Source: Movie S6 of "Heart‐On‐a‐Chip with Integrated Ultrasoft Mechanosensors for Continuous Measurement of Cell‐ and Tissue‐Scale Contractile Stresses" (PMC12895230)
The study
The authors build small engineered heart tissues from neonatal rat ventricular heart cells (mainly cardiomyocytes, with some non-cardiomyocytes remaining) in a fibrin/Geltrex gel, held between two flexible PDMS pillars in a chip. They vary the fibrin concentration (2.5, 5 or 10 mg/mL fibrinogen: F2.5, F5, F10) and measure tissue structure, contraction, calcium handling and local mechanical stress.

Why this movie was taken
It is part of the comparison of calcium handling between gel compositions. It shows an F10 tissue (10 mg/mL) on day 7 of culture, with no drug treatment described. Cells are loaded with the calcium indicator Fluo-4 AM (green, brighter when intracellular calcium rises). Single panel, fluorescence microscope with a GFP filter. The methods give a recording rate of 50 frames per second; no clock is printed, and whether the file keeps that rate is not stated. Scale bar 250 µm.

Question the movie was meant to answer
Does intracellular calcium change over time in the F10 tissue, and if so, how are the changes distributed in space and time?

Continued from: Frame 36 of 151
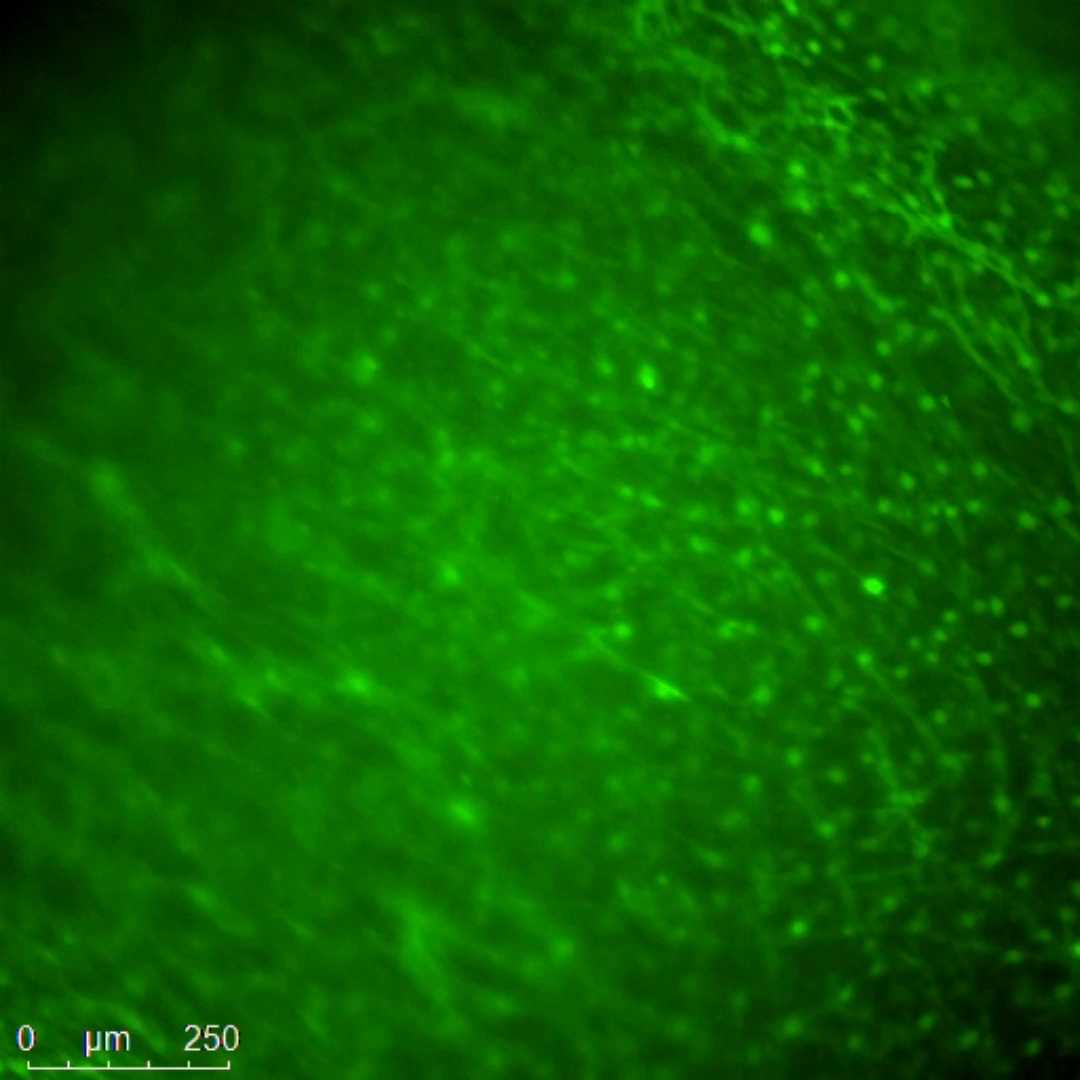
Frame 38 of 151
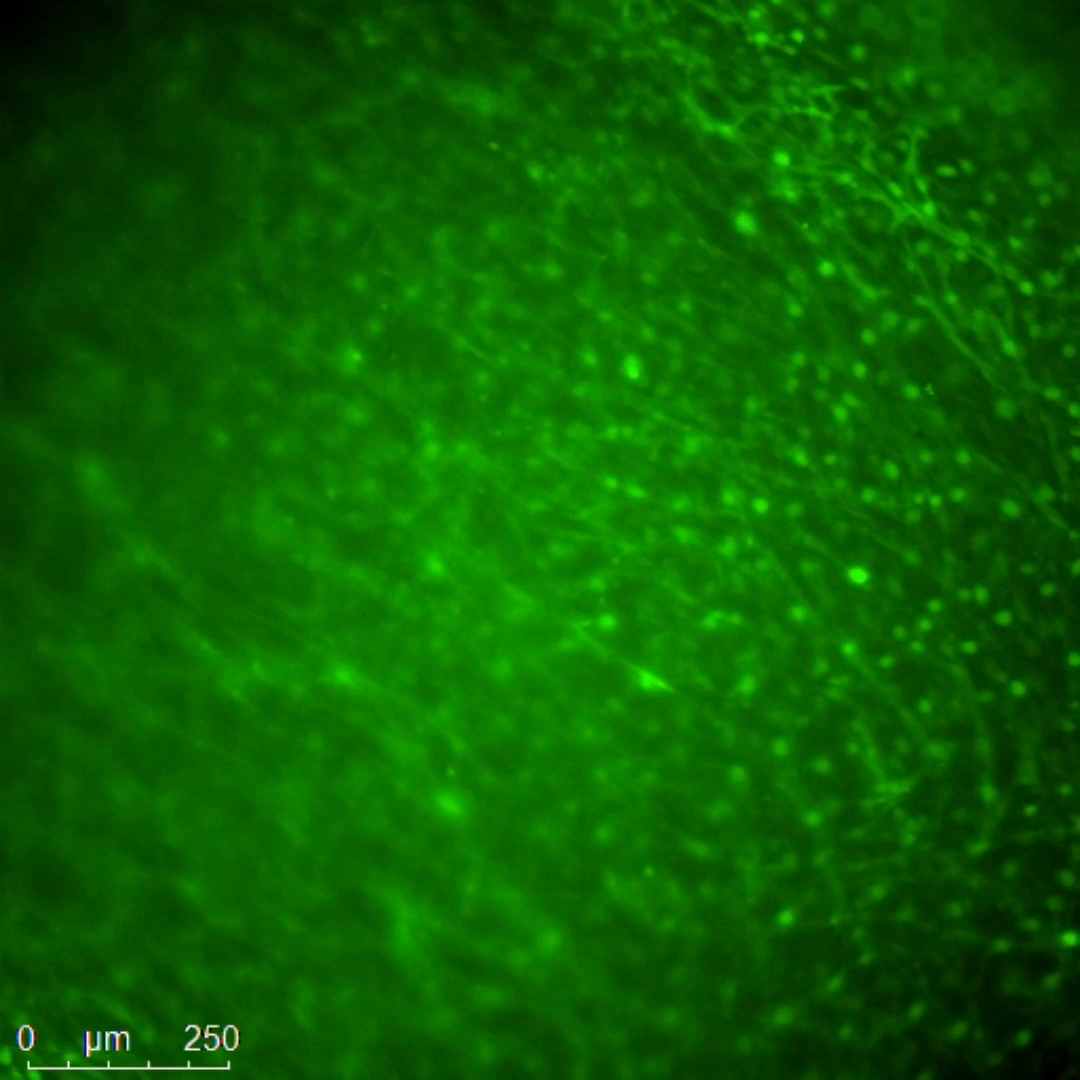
The second beat has moved into its main mechanical phase: nearly the whole visible tissue swings about 20 µm along the direction of its aligned strands, with more of the travel in the first frame than in the second. Rounded cells, middle cells and strands on both flanks move by almost the same amount, so this region is mostly being carried rather than shortening locally. The swing passes through the resting position and ends about 9–14 µm beyond it on the other side. Elastic rebound alone should stop near rest, so an active pull from the opposite direction, perhaps nearer the other pillar, is likelier. The first group's branching strands still hold a high Fluo-4 signal, which fits.

On the opposite flank, the strands blur and dim within these two frames, and the average signal there falls to about half of its rise, so calcium removal is under way. The rounded cells sharpen at the same time, so the tissue is probably also moving in depth, and defocus exaggerates the fading of single strands. The rounded cells still show no clear transient.

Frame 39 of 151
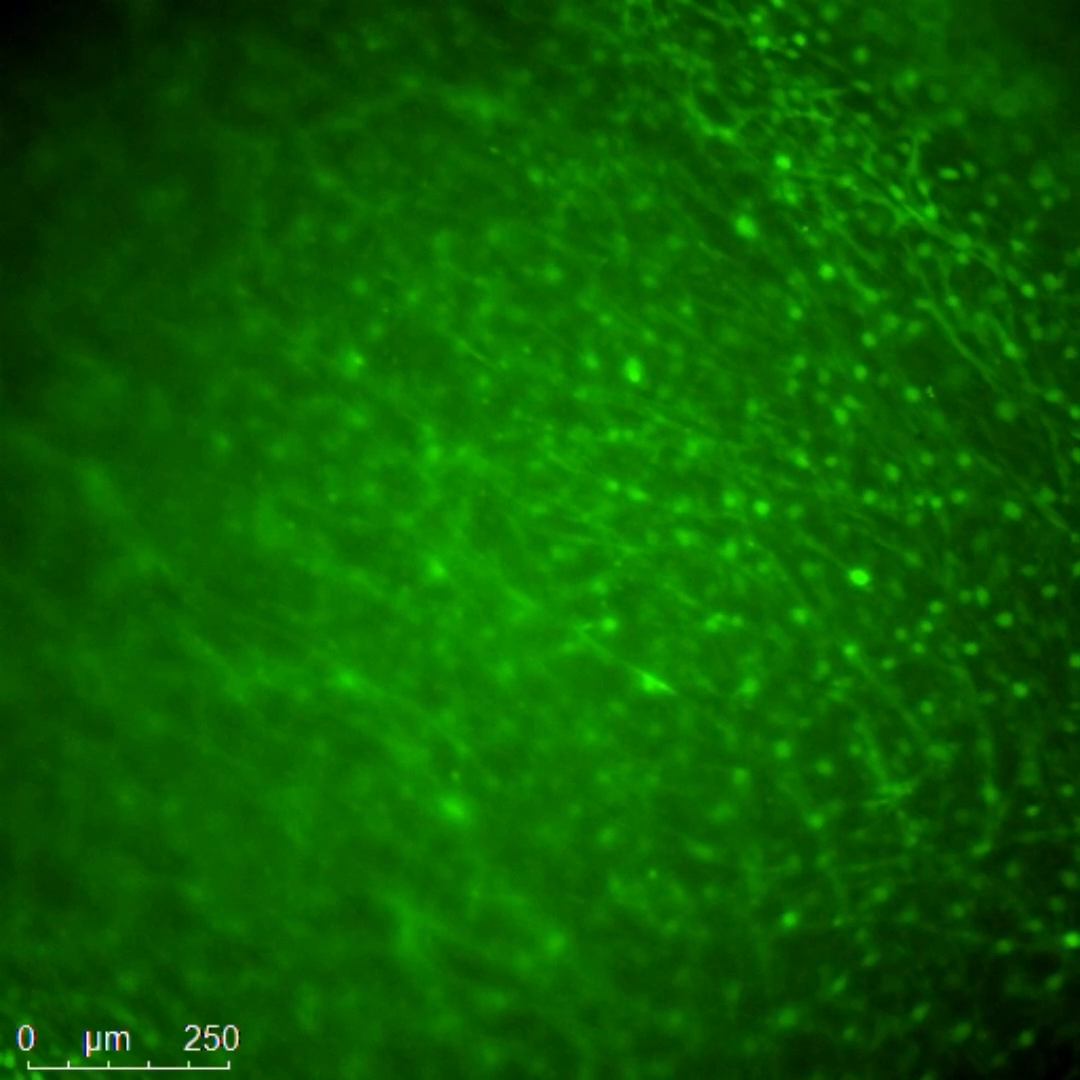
The tissue has passed its mechanical turning point in the second beat and begins to relax, while calcium in the first group of cardiomyocytes is still falling. Most cells move about 3–7 µm in this frame, back toward their resting positions and against the direction of the previous two frames, as expected when contractile force drops below the pull of the stretched gel and pillars. The return is not uniform: cells on the opposite flank and in the adjoining middle go furthest, and those among the rounded cells least, so small local strains add to the bulk movement seen at frame 38.

The first group's branching strands dim in Fluo-4 but most remain clear, with about half of the flank's rise left, consistent with removal by SERCA and the sodium-calcium exchanger; a small focus change could add to it. The opposite flank stays blurred with no new transient, and the rounded cells hold steady. Relaxation thus starts well before the calcium signal has returned to rest.

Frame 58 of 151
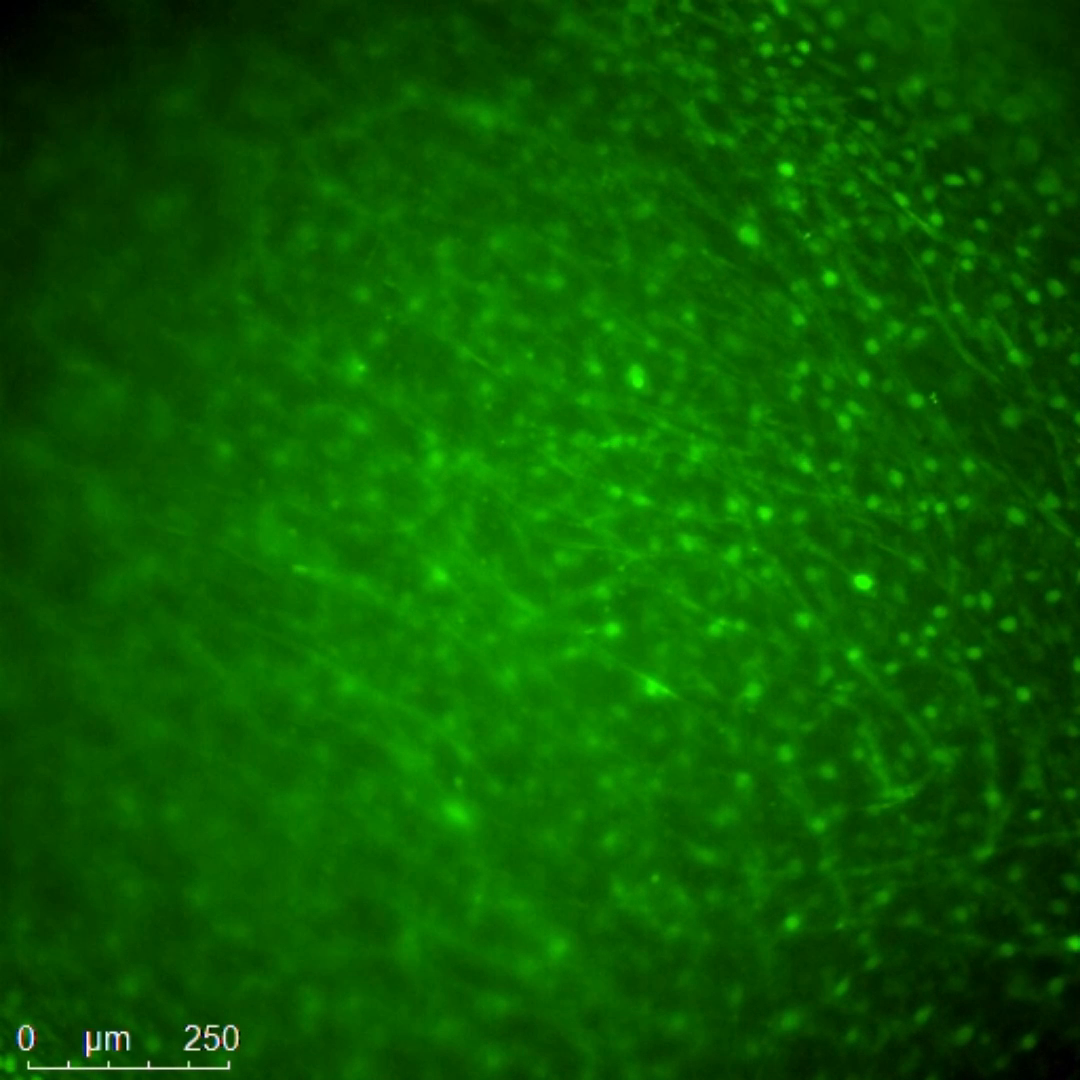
Cardiomyocytes of both flanks complete their second calcium decline, and the tissue settles into diastole. Cells travel the remaining 5–9 µm back to their resting positions by about frame 42, then hold still to within 1 µm although calcium is still falling. The first group's branching strands fade in Fluo-4 until about frame 49 and then stay faint; blurred strands on the opposite flank fade over the same period. The beat was therefore a full mechanical cycle: a shift one way along the strands, a larger swing through rest to the other side, and a return.

In the still tissue, single cells fire outside the beat. A short row of neighbouring cells in the middle brightens together at frames 47–48 and fades by about 55, and separate small cells light near frames 45–46. The thin cell that fired at frames 23 and 33 fires again at frames 56–57, which is why it looks sharp at frame 58. Since nothing moves, these are real local transients. The row lights as a unit, so its cells are probably coupled to one another, but none of this spreads to the flanks, so coupling to the rest of the tissue seems poor.

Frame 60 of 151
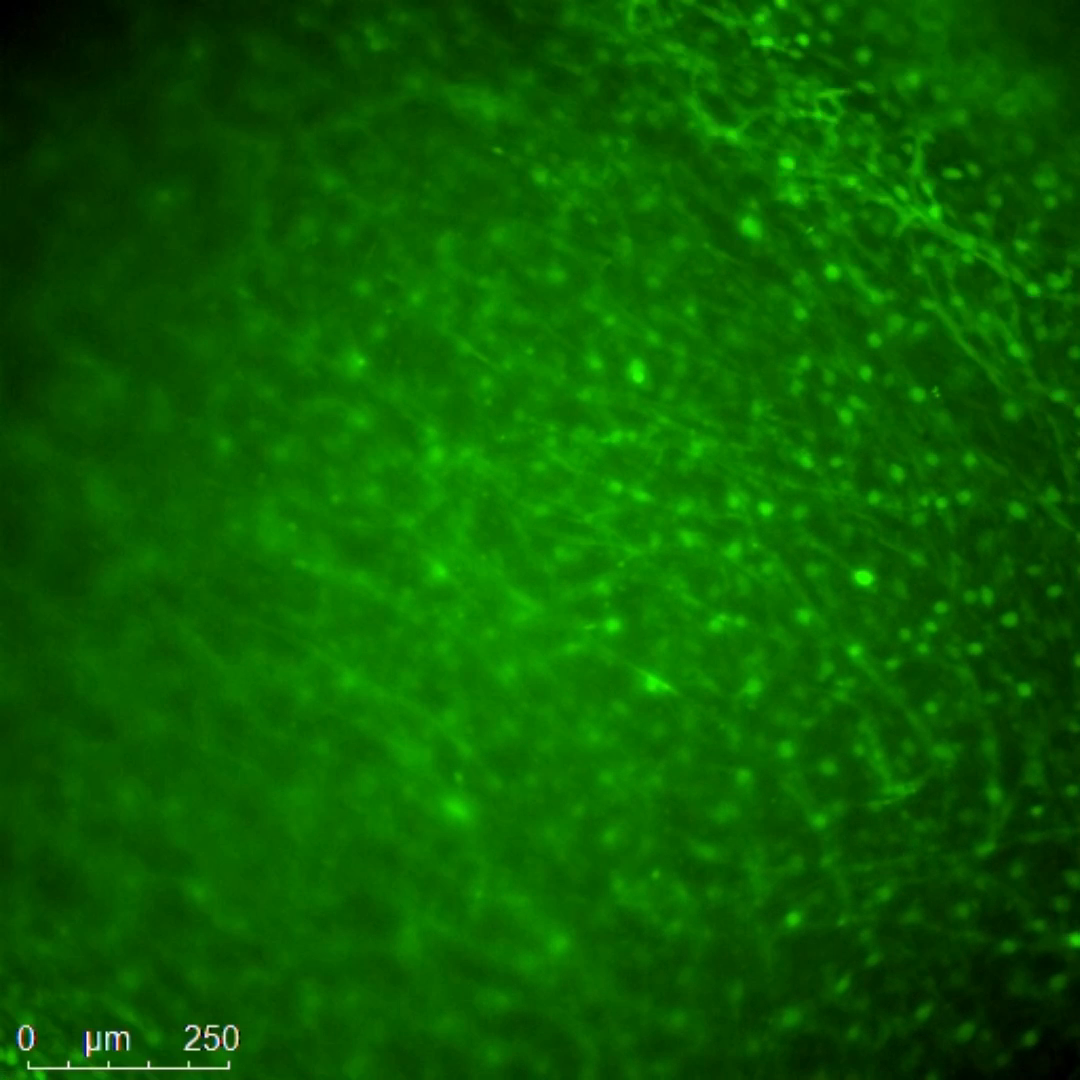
The first group of cardiomyocytes starts a third beat, and this time the order of calcium and movement is clear. Its branching strands, faint at frame 58, stand out in Fluo-4 by frame 59 while the cells around them stay almost still. Only by frame 60 do those cells shift about 8 µm toward the flank, and cells farther away about 5 µm. Calcium rising before movement fits calcium-triggered contraction. The rounded cells are carried along without brightening.

This group's beats are now about 28 and then 23 frames apart, so its rhythm is slightly irregular. On the opposite flank only diffuse patches have begun to rise by frame 60, with no strand yet clear, so the first group leads by about two frames, as in the first beat. In the second beat the order was reversed, so the site that fires first changes from beat to beat.

The thin cell that fired alone just before frame 58 is now fading. Its transient came one to two frames before this beat, but the strands around it are still dark when the first group fires, so it did not visibly trigger the beat.

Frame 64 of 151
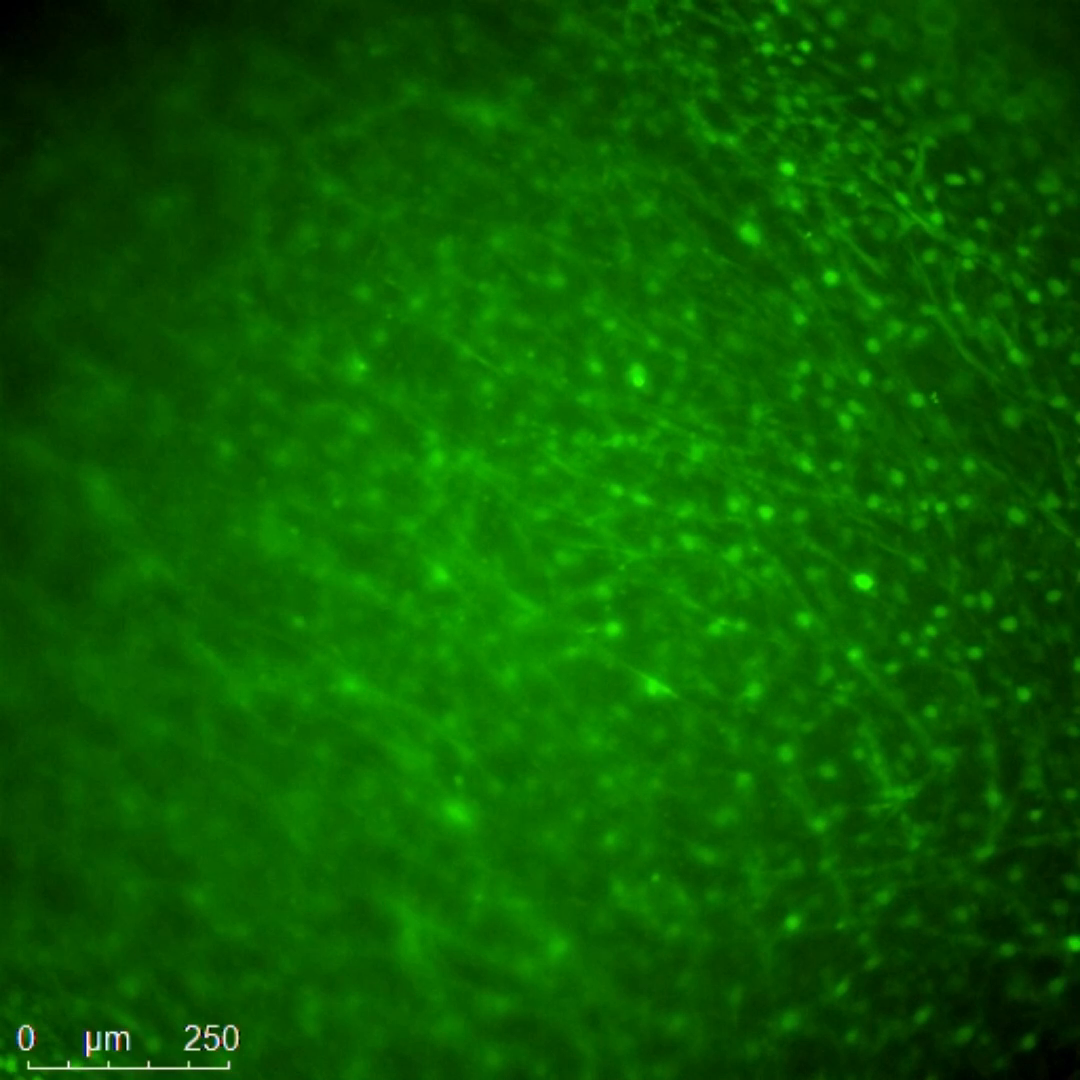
The third beat has now reached the later-firing flank, while force across the tissue passes its peak. Aligned strands on that flank, indistinct at frame 60, stand out in Fluo-4 at frame 61 along with diffuse patches that are probably deeper cells. They follow the first group by about two frames, or 40 ms at the stated rate. The far end of the rounded-cell flank rises with them rather than with the first group. With the first beat, this makes two of three in which the first group leads. That is compatible with delayed conduction or separate pacemakers.

Cells around the first group move about 3 µm further toward it by frame 61, then turn back and travel roughly 10 µm, reaching within 1–2 µm of rest by frame 64. Its branching strands fade gradually, with about a fifth of the rise left. Cells on the later flank stay displaced a frame or two longer but also return by frame 64, so this is relaxation of the whole tissue rather than a pull by that flank. That flank's strands soften from frame 63, through calcium removal, defocus or both. The rounded cells again move without a clear transient.

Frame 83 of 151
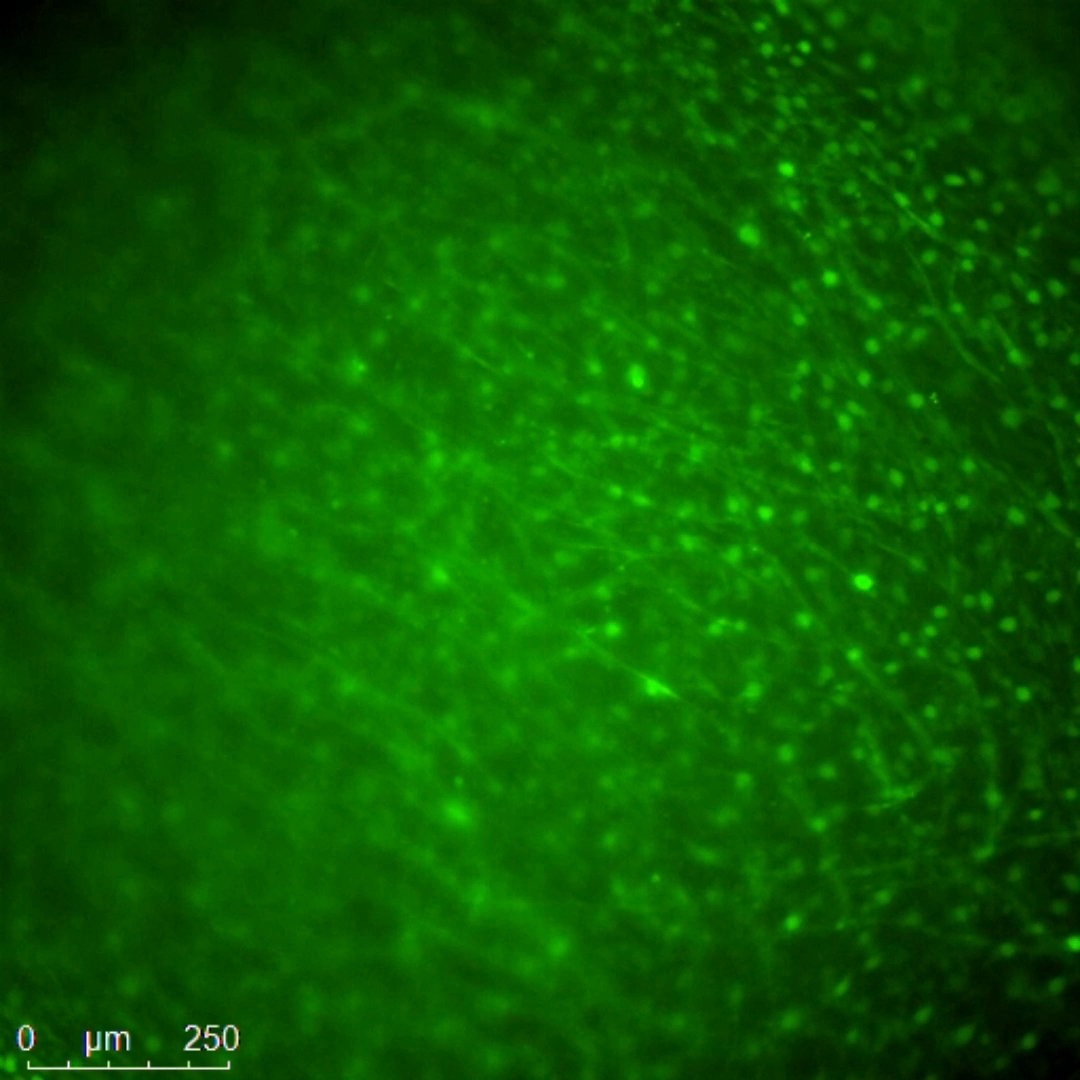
The tissue is finishing its third beat, with calcium falling long after movement has ended. Cells on both flanks and in the middle hold almost the same positions from frame 64 to frame 83, while the diffuse Fluo-4 patches on the later-firing flank, probably deeper cardiomyocytes, fade gradually. Motion and focus change explain little of this decline, so it probably reflects removal by SERCA and the sodium-calcium exchanger. Fluo-4's high calcium affinity can also stretch the apparent tail beyond the force.

In the otherwise still tissue the thin cell near the later-firing flank fires again at frames 71–72 and fades by about frame 80. This is the same cell that fired at frames 23, 33 and 57, which came about 15, 25 and 21 frames after the preceding beat began, against 13 now. Other small cells light separately, one near frame 69 and one near 75. So many different delays fit poorly with a release tied to the main beat and better with cells running on their own rhythm.

The first group's strands remain traceable, but no fourth beat has started, although one is about due.

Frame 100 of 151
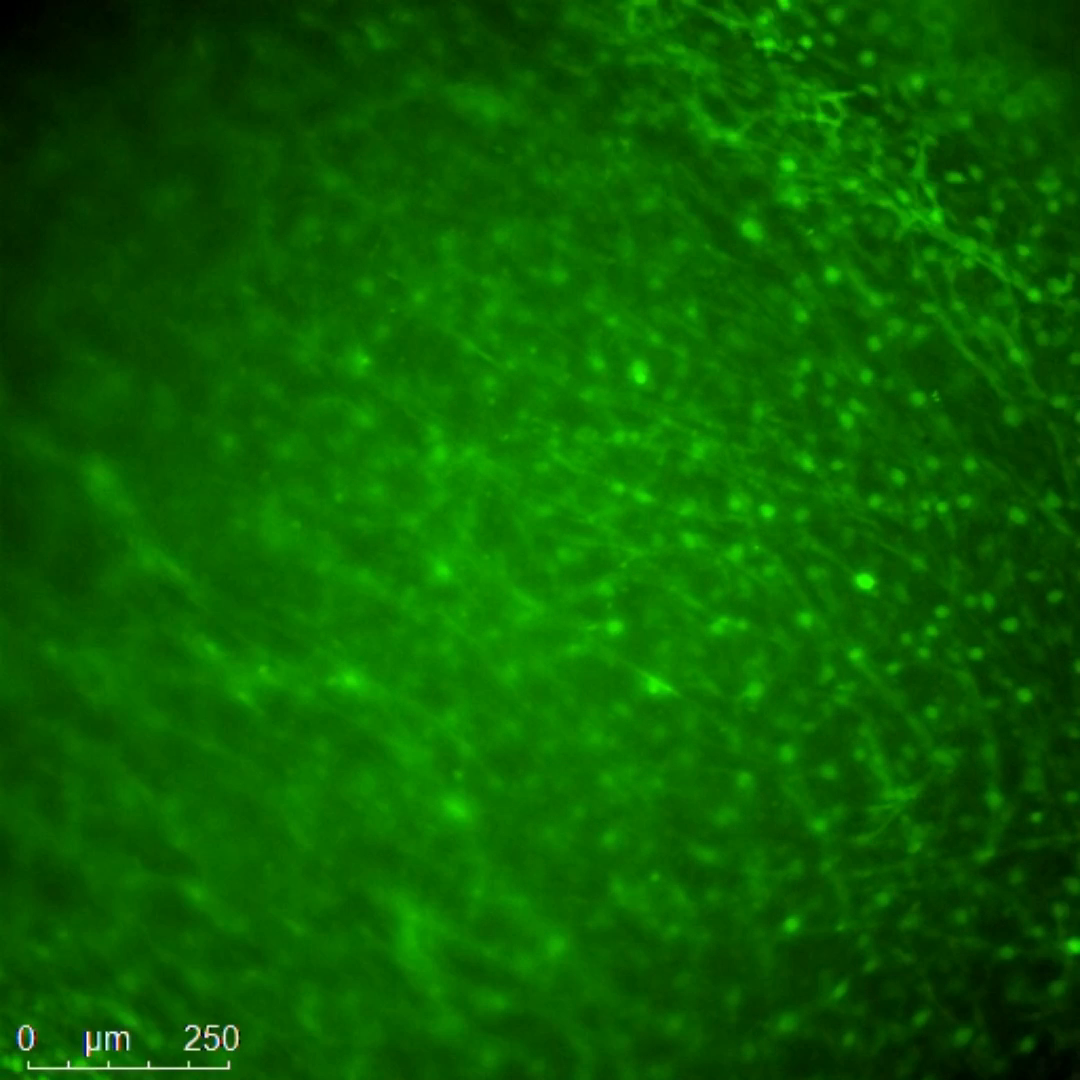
The cardiomyocytes break a long diastole with a fourth beat on both flanks, this time led by the opposite one. From frame 83 to 97 the tissue stays almost still and Fluo-4 shows no tissue-wide transient. Small cells still fire by themselves: two neighbours near the opposite flank light together around frames 84 and 97, and another cell near 91. Then diffuse patches on the opposite flank rise at frame 98, its strands by frame 99, and the first group's branching strands are strong only by frame 100, about one frame later.

The first group waited about 41 frames this time, against 28 and 23 before, roughly 0.8 s at the stated rate. That is not a doubled interval, so a beat simply blocked from a steady pacemaker fits poorly. Spontaneous pacemaking that varies from beat to beat, as is common in neonatal cardiomyocytes, is likelier. Both flanks fire again after this pause, so they are probably linked, with whichever side reaches threshold first leading.

Cells on the opposite flank have moved about 7 µm and those near the first group about 4–5 µm, so force is just starting behind calcium. The rounded cells remain silent.

